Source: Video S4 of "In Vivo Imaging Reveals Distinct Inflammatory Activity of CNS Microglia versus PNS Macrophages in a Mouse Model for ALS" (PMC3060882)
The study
The authors use time-lapse two-photon imaging in living, anaesthetised mice to compare microglia in the spinal cord with macrophages in peripheral nerves, over the disease course of the SOD1-G93A mouse model of amyotrophic lateral sclerosis (ALS). They also cut single axons with a laser and film how nearby cells behave.

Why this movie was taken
It is one of a set filmed in control mice and in mutants at different disease stages. This one is a 75-day-old SOD1-G93A mouse (preclinical stage), in the lateral column of the exposed lumbar spinal cord. Microglia (also monocytes and macrophages) express EGFP, shown green; projection neurons and their axons express EYFP, shown red. Rostral is left. A single axon is cut by focusing the laser on it at 0 min; the lesion is autofluorescent, near the image centre. Arrows may mark sites of interest. Each frame is a maximum intensity projection of a z-stack, 85 s apart. The printed clock runs from -15 to 75 min. Scale bar 20 µm.

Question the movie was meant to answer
How do microglia and the cut axon behave before and after the laser cut, where, and when?

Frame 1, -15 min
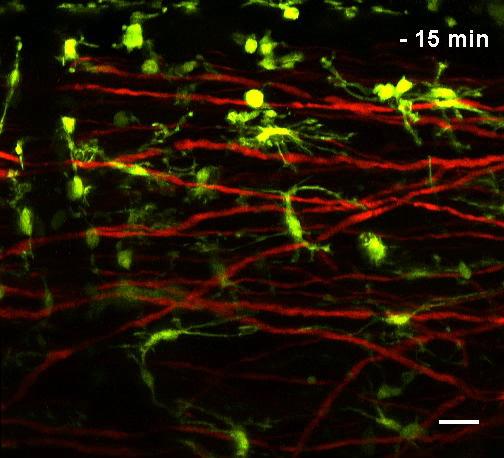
The lateral column is white matter: long projection axons, labelled with EYFP, run mostly rostrocaudally to carry signals along the cord. Between them sit EGFP-expressing microglia, the resident immune cells. In healthy CNS tissue, microglia keep their somata nearly still while their fine processes continually extend and retract, sampling their surroundings. Damage releases ATP, which is known from other work to draw those processes in through P2Y12 receptors. Cutting one axon tests this rapid response, and whether mutant SOD1 has already altered it before symptoms, while also showing how the severed stumps behave.

At 15 minutes before the cut, the tissue shows its baseline. Most axons are smooth and continuous, without widespread beading or fragmentation, consistent with a preclinical stage; apparent ends may simply be axons leaving the imaged volume. Microglia are spread among them, and their processes converge on no common target. Their shapes vary: one cell bears a dense fan of branches, while others are elongated with a few long processes lying along or across axons. Rounder EGFP cells with few processes, mainly toward one edge of the field, could be reactive microglia or monocytes/macrophages, since the reporter marks all of these. A single frame cannot show how actively the processes are surveying.

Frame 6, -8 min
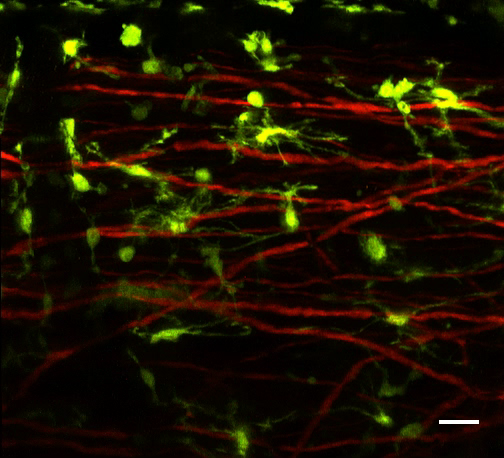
Before any injury, microglia are already surveying: cell bodies mostly hold position while actin-driven processes extend and retract independently. The elongated microglial cell near the centre withdraws the process that rested on an oblique axon and shortens its long arching branch. This exposes a narrow gap where a thin side branch appears to leave the axon, possibly a node of Ranvier. It cannot be the laser lesion, which is still minutes away. Just rostral, a finely branched microglial cell becomes clearer as its soma appears; a slight focus shift could contribute.

Other EGFP cells behave differently. A small, compact cell crosses several axons in steady steps, covering roughly 45–50 µm in seven minutes. That speed suggests a migrating monocyte rather than resident microglia. Beside the densely branched microglial cell, another cell spreads ruffled, sheet-like protrusions and then pulls them in.

The axons keep their courses without new beading, and no shared target draws the processes. Later convergence can be judged against this restless baseline.

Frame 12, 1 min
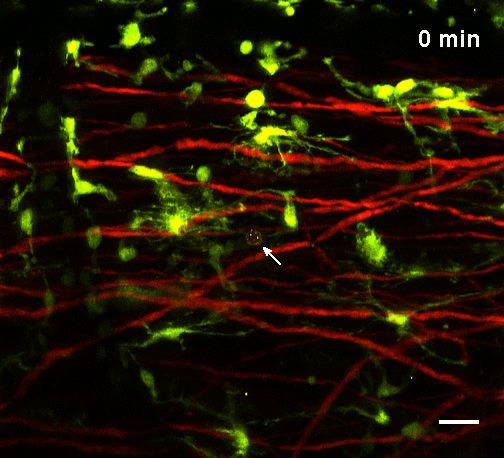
The laser has just cut the thin axon beside the oblique one, and nearby microglia are beginning to change shape. The autofluorescent lesion, about 8 µm wide, sits against this axon. Its EYFP falls to about half over roughly 15 µm at the lesion while the flanking stretches keep theirs, so the damage is local; bleaching by the laser could contribute. The cut ends have not swollen. The oblique axon keeps its presumed nodal gap, so it does not appear to be the target.

The long, fine processes that crossed the lesion site are gone, either destroyed by the laser or rapidly retracted. The densely branched microglial cell now sends thin, bulb-tipped branches across the thick axon on its lesion-facing side. Its soma stays put, as expected if released ATP is starting to steer its processes, though nothing has reached the lesion yet. Cells farther away also changed shape, so a focus shift or a pause for the cut may contribute.

A compact EGFP cell travels about 60 µm from −8 min, on a course it held before the cut. It passes no nearer than about 58 µm to the lesion site and reaches the densely branched cell, so injury did not trigger its migration.

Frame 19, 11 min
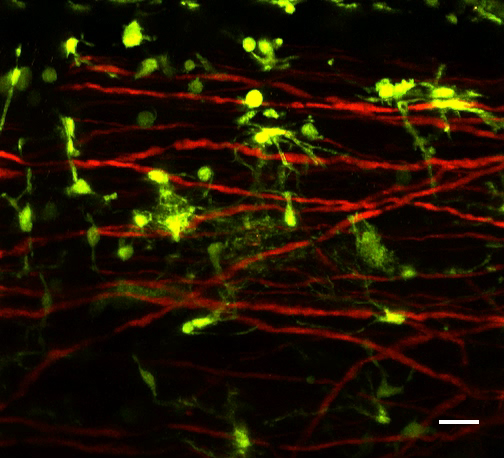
Microglia around the lesion are now responding together: most redirect processes while their somata hold still, but one also begins to move its cell body. That is what a diffusing damage signal such as ATP acting on P2Y12 would produce [PMC7769883], though neither is imaged here. The densely branched cell extends its bulb-tipped branches past the thick axon, advancing roughly 15 µm in ten minutes. From about 5 min a faint mesh of fine processes gathers around the lesion, and by 8–11 min it is dense and reaches the lesion's edge.

The elongated microglial cell across the oblique axon stayed in place until 5 min. It then draws in its rear process, shortens into a compact body and carries that body about 10 µm toward its wound-facing branches by 11 min, as in early migration. The finely branched rostral cell loses much of its radial fan, probably shifting membrane toward the damage.

The compact EGFP cell has stopped beside the densely branched cell, shifting only about 5 µm in ten minutes; other rounded cells are not visibly recruited. In the cut axon, the EYFP-poor stretch deepens and reaches several micrometres farther caudally, without a bulb. The oblique axon is otherwise unchanged. At this preclinical stage, targeted process responses are evidently preserved.

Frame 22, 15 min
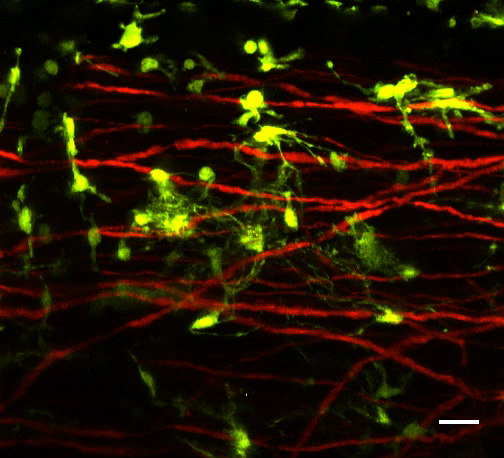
Microglia have now closed on the wound: their scattered process tips condense into a compact shell around the autofluorescent lesion. At 12 min the processes still form a loose mesh about 40–50 µm across. By 14 min most of it has gathered into a ball roughly 12 µm wide, which then brightens as more EGFP-filled cytoplasm packs into it. So rapid a collapse suggests many tips climbing one steep, local gradient, probably ATP. In other CNS laser injuries, such shells are thought to wall off damage.

The shafts trailing behind these tips stand out as strands, including strands from the rostral group and from the compacted cell across the oblique axon. That cell keeps translocating: its soma moves another 7–8 µm at about 2 µm/min and is now some 14 µm closer to the lesion than at the cut. Other nearby somata hold position.

A caudal microglial process reaches the place where the cut axon passes the oblique one, about 40 µm from the lesion. The compact EGFP cell leaves the densely branched cell and turns back caudally, moving about 20 µm without heading for the lesion. The severed axon still shows no clear bulb.

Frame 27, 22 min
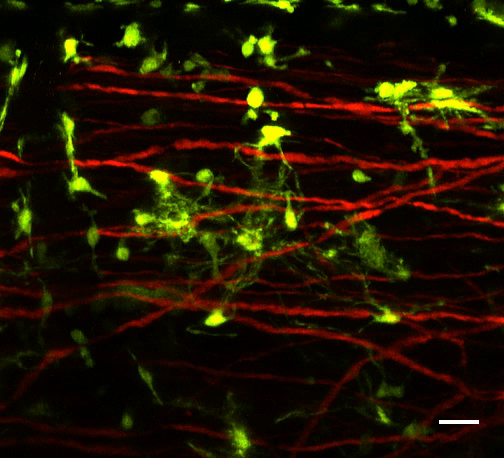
Microglia now hold the shell and polarise toward it instead of sending in a new wave. The shell stays about 12 µm wide around the lesion, but its loose mesh sharpens into bright clumps with fine strands radiating outward.

The densely branched microglial cell shows the polarisation best. Between 15 and 19 min it withdraws the long processes on its far side and ends with a compact soma whose remaining branches mostly cross the thick axon toward the wound. Membrane and actin are probably being reallocated to the stimulated side. The microglial soma across the oblique axon advances about 5 µm more and slows, having translocated some 20 µm since about 5 min, a short migration. In the rostral group, a round dark lumen about 7 µm across opens in one cell's dense body at 21–22 min, possibly a vacuole.

The caudal microglial process creeps about 5 µm along the cut axon toward the lesion. From 18 min the axon just ahead of it holds about half as much EYFP again as before, an early sign of axoplasm building up. The compact EGFP cell drifts some 10–15 µm farther off, so it still ignores the wound.

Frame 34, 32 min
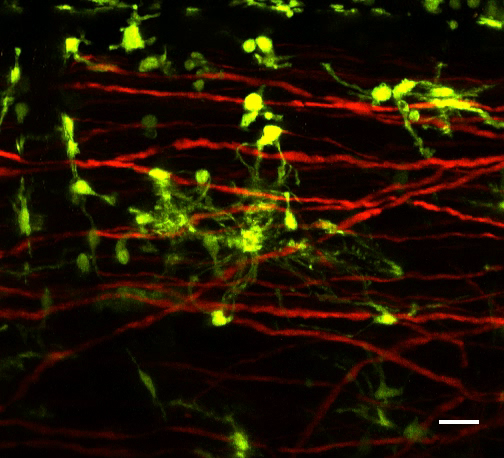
The cut axon begins to swell about 30 µm caudal to the lesion while microglia keep feeding processes into the wound. At 24 min EYFP collects on the axon's course, immediately ahead of the microglial process that has crept along it, and EGFP-bearing tips then thicken over that spot. The thread of axon between swelling and lesion is still present. In other CNS axons, calcium entry soon after injury breaks down the cytoskeleton and produces such bulbs [PMC5109185]. Whether microglial contact promotes the swelling or merely finds it is unknown.

The shell stays compact, about 12 µm wide, but it brightens, and the fine mesh around it thickens, especially toward the densely branched cell. Recruitment therefore continues, though more slowly than in the first 15 minutes.

The microglial cell across the oblique axon loses its last slender far-side process between 22 and 28 min, and its soma comes to rest about 43 µm from the lesion, against 62 µm at the cut. On the caudal side, a broad, spongy EGFP-bearing cell still visible at 31 min is reduced to fine strands by 32 min. Neighbours stay sharp, so this is probably an abrupt retraction, although the cell had faded with focus earlier.

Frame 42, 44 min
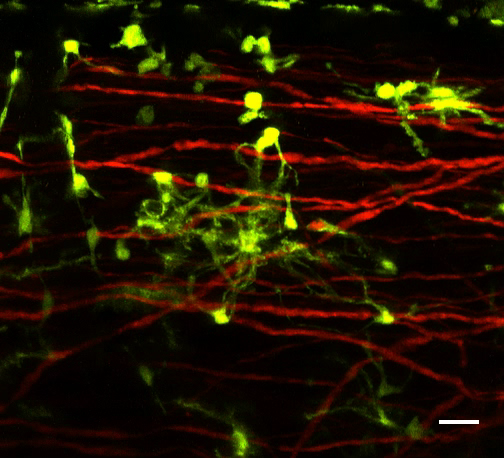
Axoplasm keeps accumulating in the cut axon's caudal stump, beneath an EGFP-bearing microglial process. About 30 µm caudal to the lesion, EYFP at the swelling roughly doubles between 32 and 44 min and forms a blunt end beside the oblique axon. The thin thread linking it toward the lesion fades to about half from 38 min, so the stump is separating from the injured stretch. The process capping it runs back to a microglial soma lying farther caudally. Whether this stump is proximal or distal depends on which way the axon runs, which the movie does not show.

Microglia keep their hold on the wound and build outward from it. By 44 min the compact ball has become star-shaped, with strands radiating through a broader mesh that bridges to the rostral group.

Within that group, a lumen about 10 µm across opens among the branches at 35–36 min, and by 38 min a distinct EGFP-bounded ring appears about 10 µm farther rostral. It widens from roughly 8 to 11 µm and persists to 44 min. That suggests a phagocytic cup, a large vacuole or a process curled around an unlabelled cell; no cargo is visible, so engulfment is unproven.

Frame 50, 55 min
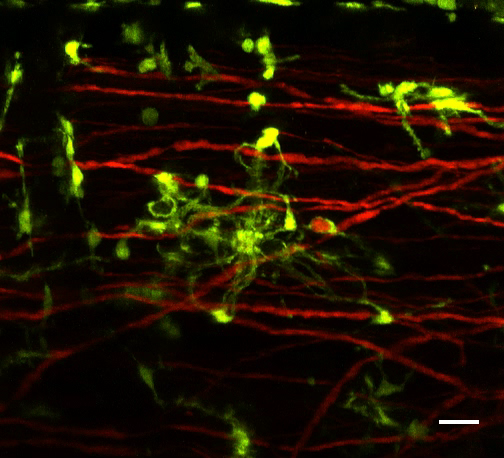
The cut axon's caudal stump swells into an end bulb, and an EGFP-bearing microglial process closes around it. The EYFP-filled end rounds up by 48–49 min, and by 55 min it is an oval about 10 µm long, capped by EGFP on its caudal side, while the trailing EGFP strand thins. The thread that joined it toward the lesion has almost vanished, so the bulb now ends the surviving axon. In other injured CNS axons, calcium entry, cytoskeletal breakdown and fragmentation on both sides of the cut precede such bulbs [PMC5109185]. Engulfment of shed axoplasm could look similar, and projection may exaggerate the contact.

The rostral EGFP ring is remodelled rather than static: its wall turns lumpy at 49–51 min, blurs, then re-forms clearly by 55 min. It contains no clear EYFP, so a phagocytic cup or vacuole remains a guess.

Microglial processes still hold the wound, now as clumps and curved strands around dark spaces, while most nearby somata stay put.

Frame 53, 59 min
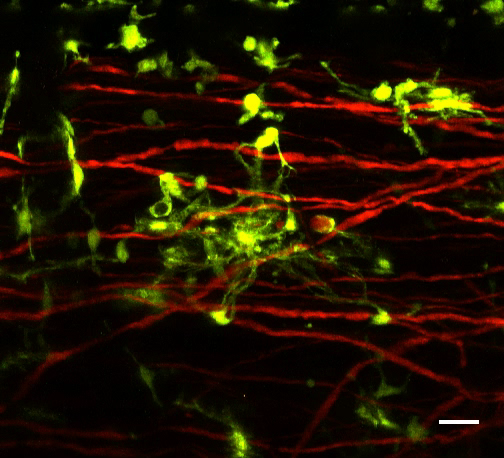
An EGFP-bearing microglial process continues to wrap the swollen axon bulb, which reaches its fullest size and then starts to lose EYFP. The bulb becomes rounder and about a quarter larger in area, near 10 µm across, and by 58 min its caudal EGFP cap continues as a thin rim around much of it. This strengthens the case for real contact, though not for uptake. At 59 min the bulb is still full-sized but about a fifth dimmer. Small EYFP spots also appear within the process mesh on both sides of the lesion. They lie on the cut axon's former course, so they are probably its fragments.

The rostral microglial group tightens its ring. An oval about 14 µm across at 55 min rounds up by 56 min, then shrinks to about 11 µm as a short EGFP neck links it to the adjacent soma. The ring therefore probably belongs to that cell, favouring a closing cup or large vacuole, still without visible cargo.

Wound-facing processes persist and nearby somata stay put. Many cells sharpen together between 56 and 58 min, so a focus shift probably explains the finer mesh, the newly visible lobed cells and perhaps when the fragments came into view.

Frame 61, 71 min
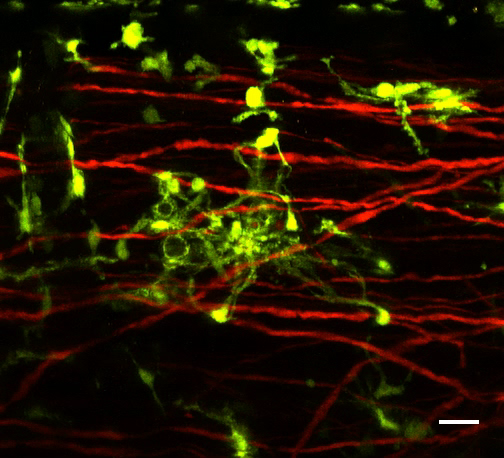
The swollen axon bulb collapses abruptly, while microglia keep remodelling around the wound. The bulb, full-sized but already dimmer at 59 min, is gone in the next frame at 61 min, leaving a ragged, lobed EGFP-bearing remnant that persists to 71 min. No EYFP reappears inside it, and neighbouring axons stay in view, so a general focus shift is unlikely. The bulb may have ruptured and spilled its axoplasm; loss of EYFP fluorescence after uptake into an acidic compartment is also possible, though complete digestion within two minutes is implausible.

Compact EYFP fragments persist along the cut axon's former course. Around a rostral one, a bright EGFP mass gathers at 62–64 min and then loosens, as if microglia were handling the debris, although uptake is not shown.

Within the rostral mesh, microglia form a second ring: a faint curved wall at 61–64 min becomes box-like by 65 min and a round, roughly 13 µm ring by 71 min. The first ring persists at about 10 µm, its wall thinning, which weakens my closing-cup reading. Large vacuoles or processes surrounding unlabelled, swelling structures such as myelin debris now seem at least as likely.

Clumped processes still hold the lesion, and nearby somata barely move.

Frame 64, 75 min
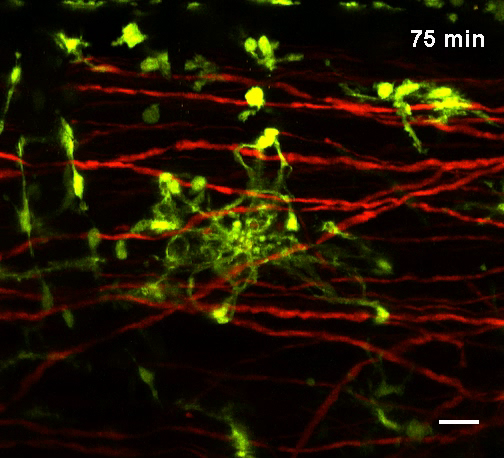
Microglia remain committed to the wound 75 minutes after the cut, but the rounded structures in the rostral mesh are being remodelled. The larger ring, still crisp at 74 min, dims to incomplete arcs by 75 min, while the smaller one's wall becomes ragged. They may be vacuoles or process loops opening or collapsing, though a slight focus shift could also thin their walls, and neither shows EYFP cargo.

Around the lesion, processes resolve into small bulbous clumps among radiating strands. The polarised cells on both sides keep their wound-facing branches and nearly fixed somata, so some local signal or adhesion probably still holds them.

Away from the wound, surveillance-like motility continues. One EGFP cell withdraws a slender process by about 15 µm between 72 and 74 min, and the crescent-shaped protrusion beneath a rounded cell breaks up, losing one arm by 75 min.

Neighbouring axons stay continuous and no new end bulb forms, so visible damage remains local.

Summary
Microglia in this white matter survey with motile processes while their somata hold position, and a focal injury redirects those processes and moves one soma. From −15 to −8 min they extended and withdrew branches with no shared target, among smooth axons. After the cut at 0 min, the densely branched cell had sent bulb-tipped branches across the thick axon by 1 min. A mesh of processes gathered from about 5 min, reached the lesion by 8–11 min and condensed into a 12 µm shell by 14 min. The cell across the oblique axon drew in its rear and carried its soma about 25 µm between 5 and 32 min, ending about 19 µm closer. The densely branched cell gave up its far-side processes at 15–19 min. This fits a local attractant, probably ATP acting on P2Y12. The shell brightened to 32 min, spread into a star-shaped mesh by 44 min and was still occupied, as clumps, at 75 min. The cut axon lost EYFP at the lesion, swelled about 30 µm caudally from 18–24 min, and formed an EGFP-wrapped bulb by 55–58 min that was gone by 61 min.

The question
For microglia, the movie answers clearly: untargeted surveillance before the cut (−15, −8 min), convergence on the lesion within about 10 minutes (11 min), a compact shell from 14 to 32 min, and sustained, remodelled contact to 75 min. One nearby soma migrated a short way, two others crept 8–10 µm, and the rest stayed nearly fixed. A compact migrating EGFP cell was not recruited.

For the axon, it answers in part. EYFP in the cut axon halved over about 15 µm at once, and that dark stretch deepened and spread caudally by 11 min. The bulb formed on the same axon's course, in its caudal stump, as the thread toward the lesion faded (38–55 min); EYFP fragments remained on both sides of the cut. This resembles acute axonal degeneration [PMC5109185]. Proximal or distal identity is unresolved. Neighbouring axons stayed continuous. In a control film of the same study, three tracked somata shifted under 10 µm in an hour; in another preclinical mutant two moved about 23 and 44 µm. The soma movement here points the same way, but single animals cannot establish a SOD1-G93A effect.

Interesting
1. A microglial process crept along the cut axon toward the lesion from about 14 min, the axon swelled just ahead of it, and the wrapped bulb vanished between 59 and 61 min, leaving a ragged EGFP remnant. The bulb may have ruptured, or its EYFP been quenched after uptake. I am confident of the sequence and the loss, but not of the cause or of whether contact promoted swelling. Faster z-stacks with a pH-insensitive axonal label, a membrane dye and microglial depletion would separate these.

2. EGFP-bounded lumens and rings, about 7–14 µm across, formed and remodelled rostral to the lesion from about 21 min, without evident EYFP cargo. They could be large vacuoles, phagocytic cups, or processes around swollen myelin. The rings are clear, but their identity is a guess. Myelin dye, extracellular dextran and later electron microscopy would test it.

3. One compact EGFP cell crossed axons at roughly 5–7 µm/min before the cut, paused beside the densely branched cell for about ten minutes afterwards, then turned back and left view by 24 min, never coming nearer than about 57 µm to the wound. It may be a monocyte patrolling independently of the signal that draws microglia. I am moderately sure of the behaviour, less of the identity. CCR2-RFP reporters, with P2Y12 blockade, could test this.

